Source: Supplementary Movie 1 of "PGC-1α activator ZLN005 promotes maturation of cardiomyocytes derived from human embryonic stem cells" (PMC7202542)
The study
The authors make cardiomyocytes from H7 human embryonic stem cells in chemically defined medium, give them either 10 µM ZLN005 (a small-molecule activator of PGC-1α, a regulator of mitochondrial biogenesis and metabolism) or DMSO as control on differentiation days 10 to 12, and later test their metabolism, structure, calcium handling and electrical activity, mostly around day 30.

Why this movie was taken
It is one of four supplementary movies used to compare spontaneous beating in control and ZLN005-treated cultures. The caption gives only the movie number, so it is unsure whether this one is control or treated. It appears to be a single transmitted-light view of a dense cell layer, with no visible fluorescent marker or label; black bars flank the image. Day of filming, frame interval, playback speed, magnification and scale are not stated.

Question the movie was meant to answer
Do the cells in this culture move spontaneously, and if so, how regular is the movement in time and how is it distributed across the field?

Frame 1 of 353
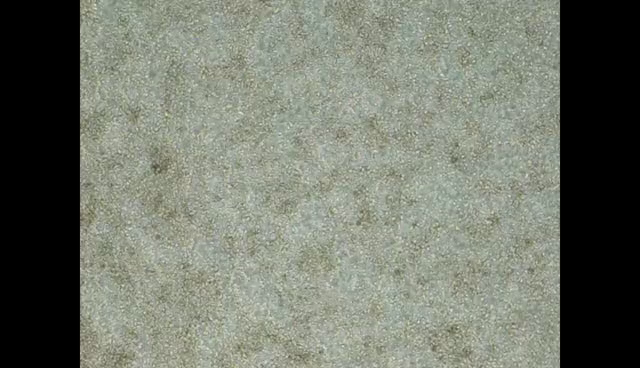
The culture is a confluent sheet of cells, presumably cardiomyocytes derived from H7 human embryonic stem cells, packed so tightly that no bare substrate or clear single-cell outline shows. Contrast here comes only from how cells refract and absorb light, so the darker patches are probably places where cells pile up or debris sits on them, and the frame cannot separate cardiomyocytes from any non-muscle cells left over from differentiation.

In other work, such immature cardiomyocytes fire on their own: pacemaker currents and rhythmic calcium release from the sarcoplasmic reticulum bring the membrane to threshold, calcium enters through L-type channels and triggers further release, and sarcomeres shorten until calcium is pumped away. Gap junctions pass the excitation on, so a well-coupled sheet twitches almost together, while poor coupling leaves separate beating islands. Each cycle costs ATP for myosin and ion pumps, which is why a PGC-1α activator such as ZLN005 might alter beating, though whether this culture received it is unknown.

The movie tests whether the sheet moves, how regularly, and how widely. For now the layer looks intact and continuous, but one still cannot tell rest from contraction; the compact dark clusters give landmarks for detecting a twitch.

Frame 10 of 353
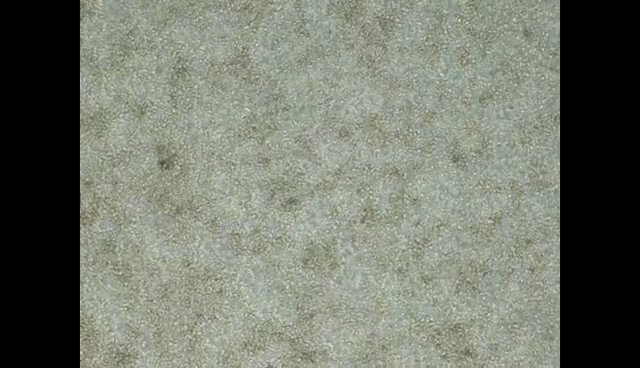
A contraction is sweeping through the sheet from the side that holds the dense cluster toward the far side. The cluster and a smaller patch near it jump inward by frame 7 and are still inward at frame 10. Far-side cells meanwhile move the opposite way, toward the cluster and at least as far, and are only swinging back by frame 10. The two sides approaching each other means the tissue between them shortens, by roughly 2 to 3% of its area at frame 7. Stage drift would carry all cells alike and cannot do this.

The shortened zone lies on the cluster's side at frame 4, spans the middle and far side at frame 7, and is near the far edge at frame 10. Such an orderly advance, without loss of amplitude, fits excitation spreading through gap junctions, with calcium letting myosin pull in each patch in turn. Tension passed through a passive layer should instead fade with distance. Each cell's own path is still partly passive, since it is drawn toward whichever neighbours are shortening. Voltage and calcium are invisible here, and one beat says nothing about rhythm.

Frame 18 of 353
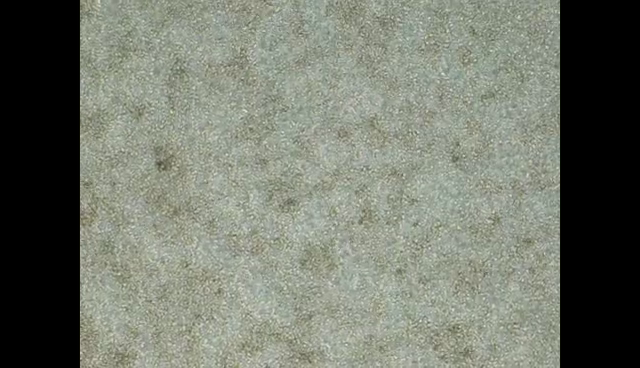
Relaxation now crosses the sheet along the same route the contraction took, so the cluster's side is already settling while the far side is still being pulled. The dense cluster eases back outward and is almost at its final position by frame 18. Upper cells on the far side instead shift quickly outward by frame 13, nearly hold to 15, then recover most of that distance. The lower far-side cells run slightly ahead of them. One dark patch there also looks narrower, though image quality could account for it.

Relaxation probably reflects SERCA and the sodium-calcium exchanger clearing cytosolic calcium, so myosin detaches and the cytoskeleton, junctions and matrix recoil. The far side's outward swing mirrors the cluster's earlier inward one and comes several frames later. The simplest reading is that the contracting zone has passed those cells and, from beyond the field, draws them after it. Far-side cells are therefore out of step because they are activated later, not because they beat independently. One cycle still says nothing about regularity.

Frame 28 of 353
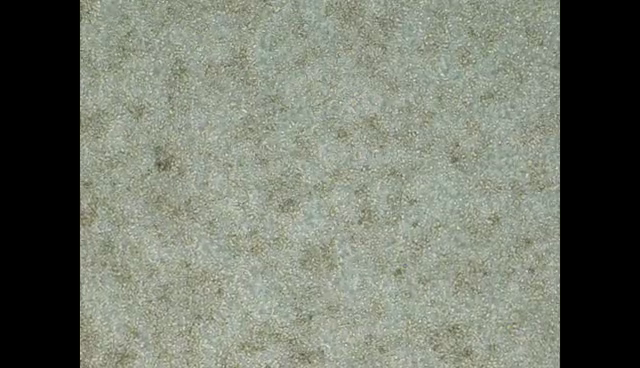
The sheet is now almost still, which most simply reads as the rest phase after relaxation. The dense cluster on the left holds its position throughout, and the patches in the middle of the culture shift only slightly, too little to call a second contraction. The earlier outward return therefore seems to have finished, with cell junctions and matrix holding the layer near its resting shape.

If this is diastole, cytosolic calcium is probably low and few cross-bridges are cycling, while pumps restore ion gradients and calcium stores. Pacemaker cells may be slowly depolarizing toward threshold, but that electrical step moves nothing and cannot be seen here. A weak or local contraction could also escape detection.

The far-side patch looks broader again only when image texture changes abruptly at the end, probably video compression, so its earlier narrowing is weak evidence of cell strain. The beat interval remains unknown until another contraction begins.

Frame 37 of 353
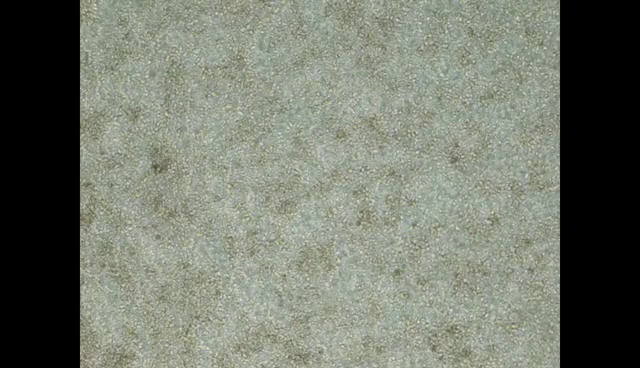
The quiet spell ends because the next contraction is entering the sheet from the cluster's side. Cells at the lower corner of that side lead, already displaced outward at frame 34. The dense cluster and the smaller patch above it start to creep at about the same time and reach their full outward position at frame 37. Middle cells follow partway, and far-side cells have barely begun to move.

At frame 37 the tissue along the near edge is shortened by about 2% in area, while the band just ahead of it is stretched by a similar amount. This fits cells near the edge being activated first and hauling on neighbours that are not yet contracting, so the cluster's outward shift is probably a passive pull toward the arriving front. It supports the reading of frame 28 as rest, since motion restarted from a settled arrangement and began in one place.

The arrangement at frame 37 closely repeats frame 1, so one beat lasts about 36 frames. The scene refreshes only about every three frames, which limits that estimate and makes the last step look abrupt.

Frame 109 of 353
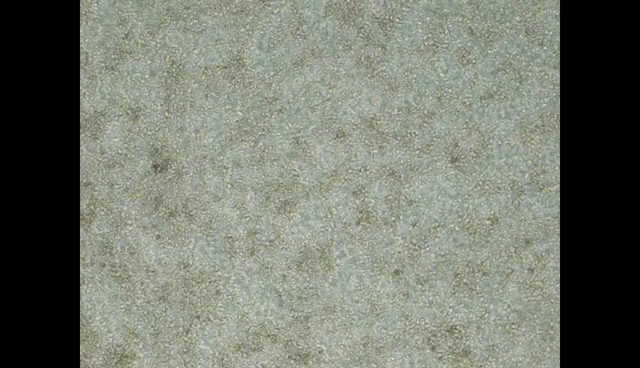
The sheet is beating repeatedly, and each beat crosses it as a travelling contraction. Two pass in this interval, reaching mid-field near frames 41 and 78, and a third has just entered at frame 109, where the cells stand much as they did at frame 37. Each time the dense cluster is drawn outward, swings inward within about five frames, gives most of that back within the next six or so, and then stays almost still until the next front arrives.

Middle and far-side cells make the same outward-then-back movement a few frames later. At frames 42 and 79 the far cells are pulled furthest toward the cluster while the cluster is already inward, so the tissue between is shortening. Far-side excursions are at least as large as the cluster's, so contraction does not die away across the field.

The long still phase, roughly frames 55 to 66 and 90 to 100, is probably diastole: calcium low, few cross-bridges cycling, pacemaker cells drifting toward threshold. The cycle of about 36 frames matches the first, suggesting a regular rhythm. Landmarks keep their resting arrangement, so the strain is elastic.

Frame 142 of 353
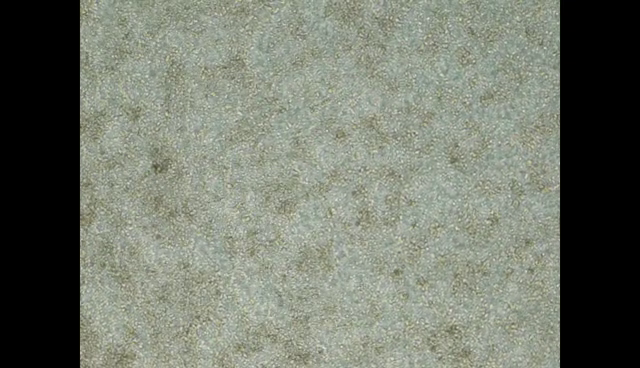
The sheet completes one more beat and the next front is entering as the interval ends, so its contractile behaviour is stable. The dense cluster is furthest inward at frame 114, has given back most of that by 120, lies at rest from about 127 to 135, and is drawn outward again at 138 to 142. Far-side cells are pulled hardest toward the cluster at 111 to 114, swing outward by about 120 and settle near 130, so they repeat the cluster's sequence several frames later and over at least as great a distance.

What looks like a partial return, a hold and a late release is therefore relaxation, rest and the start of the next beat. The roughly 33-frame cycle is close to the earlier 36, within the few frames by which timing can be trusted.

The repeated entry from the same side suggests one dominant pacemaker, probably lying beyond that edge, or a recurrent wave following the same path. Every patch follows each visible beat, so the cells in view are probably well coupled by gap junctions, although their electrical activity is not seen.

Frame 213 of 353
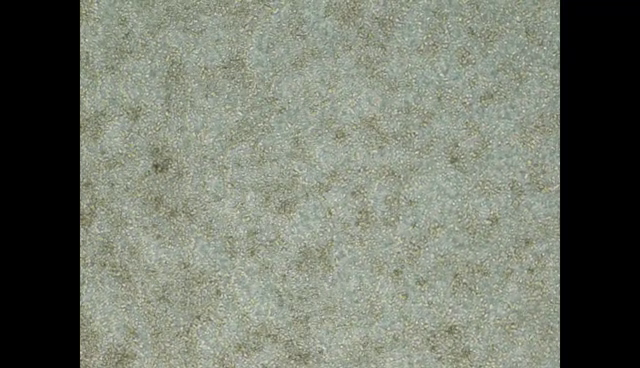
The sheet keeps its rhythm through two more beats, with the contraction reaching mid-field near frames 146 and 182 and a third entering at 211 to 213. In the second of these the dense cluster lies outward at frame 178, is furthest inward at 183, has given back most of that by 189, rests from about 196 to 207 and is outward again at 211. Each beat thus has three parts: a pull toward the arriving front, a pull after the departing one, and a rest of about half the cycle.

That order explains why outward and inward shifts both belong to one contraction. Cells nearer the edge shorten first and draw the cluster to them; then cells on its inner side shorten and draw it back past its resting place. Far-side cells, still being pulled toward the cluster at frame 183, go through the same steps a few frames later and move at least as far.

The outward state recurs at frames 142, 178 and 211, fitting cycles of about 35 frames and probably a single dominant source. Matching landmarks between frames 142 and 213 indicate elastic, reversible strain without visible remodelling.

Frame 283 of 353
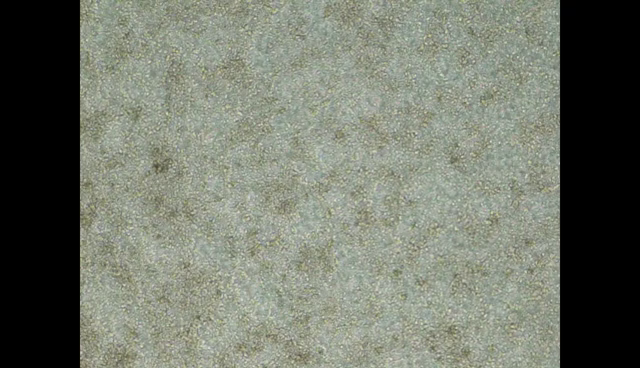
The sheet is still beating at an unchanged pace, with contractions reaching mid-field near frames 217 and 254 and another entering from 279. The dense cluster takes three positions per beat: outward at 244 to 250, furthest inward at 255, mostly recovered by 261, and at rest from about 268 to 274 before the next outward pull at 279.

The rest of the sheet shows what moves it. At frame 250 the middle patch is outward too, and both are drawn toward cells activated earlier, nearer the edge. At 255 the cluster has swung inward while upper far-side cells are pulled strongly the opposite way, so the tissue between is shortening. The inward peak is therefore best explained by later contraction of cells on the cluster's inner side; elastic overshoot may add to it but would not bring the two sides together.

This is the push and pull expected of spreading excitation, and it reaches the far side undiminished. Landmarks match between frames 213 and 283, so the culture shows no visible fatigue, remodelling or change in the direction of spread.

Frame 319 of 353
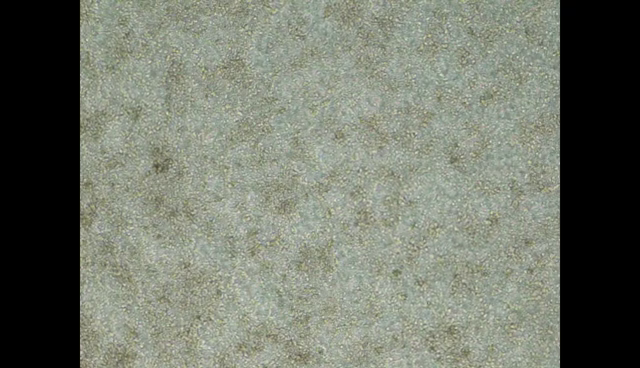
The sheet completes another beat and returns to nearly the arrangement it had one cycle earlier, so its pacemaking and elastic recoil are holding steady. The dense cluster is outward at frame 283, furthest inward at 288, back near rest by about 301 to 303, and outward again at 316 to 319.

The contraction again travels inward from the cluster's side. At frame 288 far-side cells are still drawn toward the cluster; by 298 they have swung the other way, and they settle around 303 to 307. All parts take part with similar amplitude, and the lower cells lead the upper ones slightly, so the front runs obliquely across the layer. The gradual loss of the cluster's inward displacement is probably relaxation, as calcium is cleared and cross-bridges detach, helped by recoil of junctions and matrix; motion alone cannot apportion the two.

The even timing suggests calcium stores refill and ion gradients recover similarly each beat, with ATP supply probably keeping pace. Image texture refreshes in steps, so single transitions are known only to within about three frames. None of this shows whether the culture received ZLN005.

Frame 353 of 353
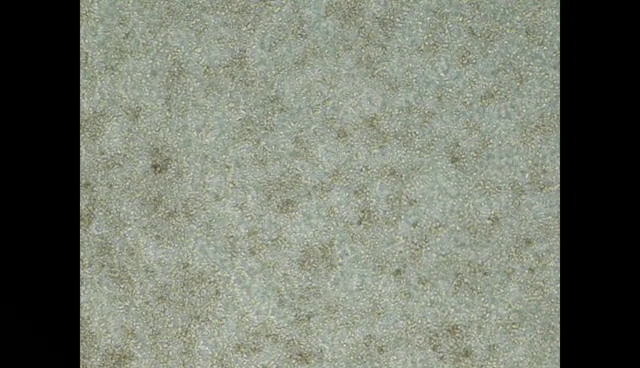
The sheet goes through one more beat, and the movie ends as the next contraction enters from the cluster's side. The dense cluster, outward at frame 319, is furthest inward at 324, has given back most of that by 333, rests until about 346 and is pulled fully outward by 351. Far-side cells follow the same course later, drawn toward the cluster at 322 to 324 and swinging outward by 331.

The two outward states differ because the front stands at different places. At 319 it has moved inward enough that the middle patch is fully displaced and the far side is starting to move; at 353 the cluster is displaced but the middle patch has gone less than halfway and the far side is near rest. Passive tension could add some lag, but the delay grows steadily with distance while the movement does not weaken, which favours conducted excitation with local contraction.

Overall, the sheet moves spontaneously at a steady interval near 35 frames, each beat crossing the field in about a quarter of that time. The repeated direction suggests one dominant source, probably beyond the cluster's edge. Actual rate, conduction speed and treatment remain unknown.

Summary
The culture behaves as a coupled contractile sheet, presumably of stem-cell-derived cardiomyocytes, crossed by one travelling contraction per beat. In other work, spontaneous depolarization raises cytosolic calcium, myosin shortens sarcomeres, and junctions pass on both excitation and tension. Here only movement is visible. Each beat enters from the side holding the dense cluster, led by the cells at its lower corner, and moves obliquely to the opposite upper corner in about 8 or 9 frames. Every patch is first pulled toward the arriving front, then pulled back past its resting place after the front has passed, then relaxes and lies still for about half the cycle. The cluster is outward at frame 1 and again near frames 37, 72, 109, 142, 178, 211, 244 to 250, 279 to 283, 316 and 351. Frame 42 shows the contraction best: cluster inward, far-side cells drawn toward it, tissue between them shortened by about 2 to 3% in area. Resting arrangements near frames 61, 133 and 342 are nearly identical, so the strain is elastic, without visible remodelling or fatigue.

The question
Largely answered. The cells move rhythmically, and with no stimulation described this is most simply spontaneous beating. Ten contractions cross mid-field, and an eleventh is entering at the end; the nine intervals average 35 frames and range from 32 to 37. The scene refreshes only about every three frames, so this scatter is no larger than the timing error and small variability cannot be measured. No beat is skipped or added. Movement fills the whole field: the far side moves at least as much as the cluster's side, but later, and all patches shorten locally by about 2 to 4%. The movement is therefore widespread and ordered, but not simultaneous. Rate in beats per minute, conduction speed and treatment remain unknown, because playback speed, scale and condition are not given. The paper's other transmitted-light movie repeats about every 21 to 23 frames, but without its playback speed or treatment this cannot be read as a drug effect.

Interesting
First, the delay grows steadily across the field while movement does not weaken. That favours conducted excitation with local contraction over tension leaking from a few active cells. In stem-cell-derived cardiomyocyte sheets elsewhere, electrical excitation spread in one direction, yet contraction did not always follow the electrical order (PMC7511828), so the motion wave is not an exact activation map. I am confident of the mechanical wave, less so of its electrical cause. Simultaneous voltage or calcium mapping of the same field would test it.

Second, each patch is displaced in two opposite directions per beat without being excited twice. The pull toward cells that contract earlier, then toward those that contract later, explains this, though elastic overshoot may add. Sheets on rigid plastic or glass can also move in several phases despite identical action potentials, attributed to uneven adhesion (PMC9299844). Traction-force microscopy with calcium imaging, then a myosin inhibitor such as blebbistatin, would separate active from passive motion.

Third, all beats come from the same side. A fixed pacemaker beyond that edge is the simplest cause, but a wave circulating through the dish would look the same here. Confidence in the direction is high, in the source low. Fast optical mapping of the whole well, then cutting or locally silencing the suspected source, would decide.

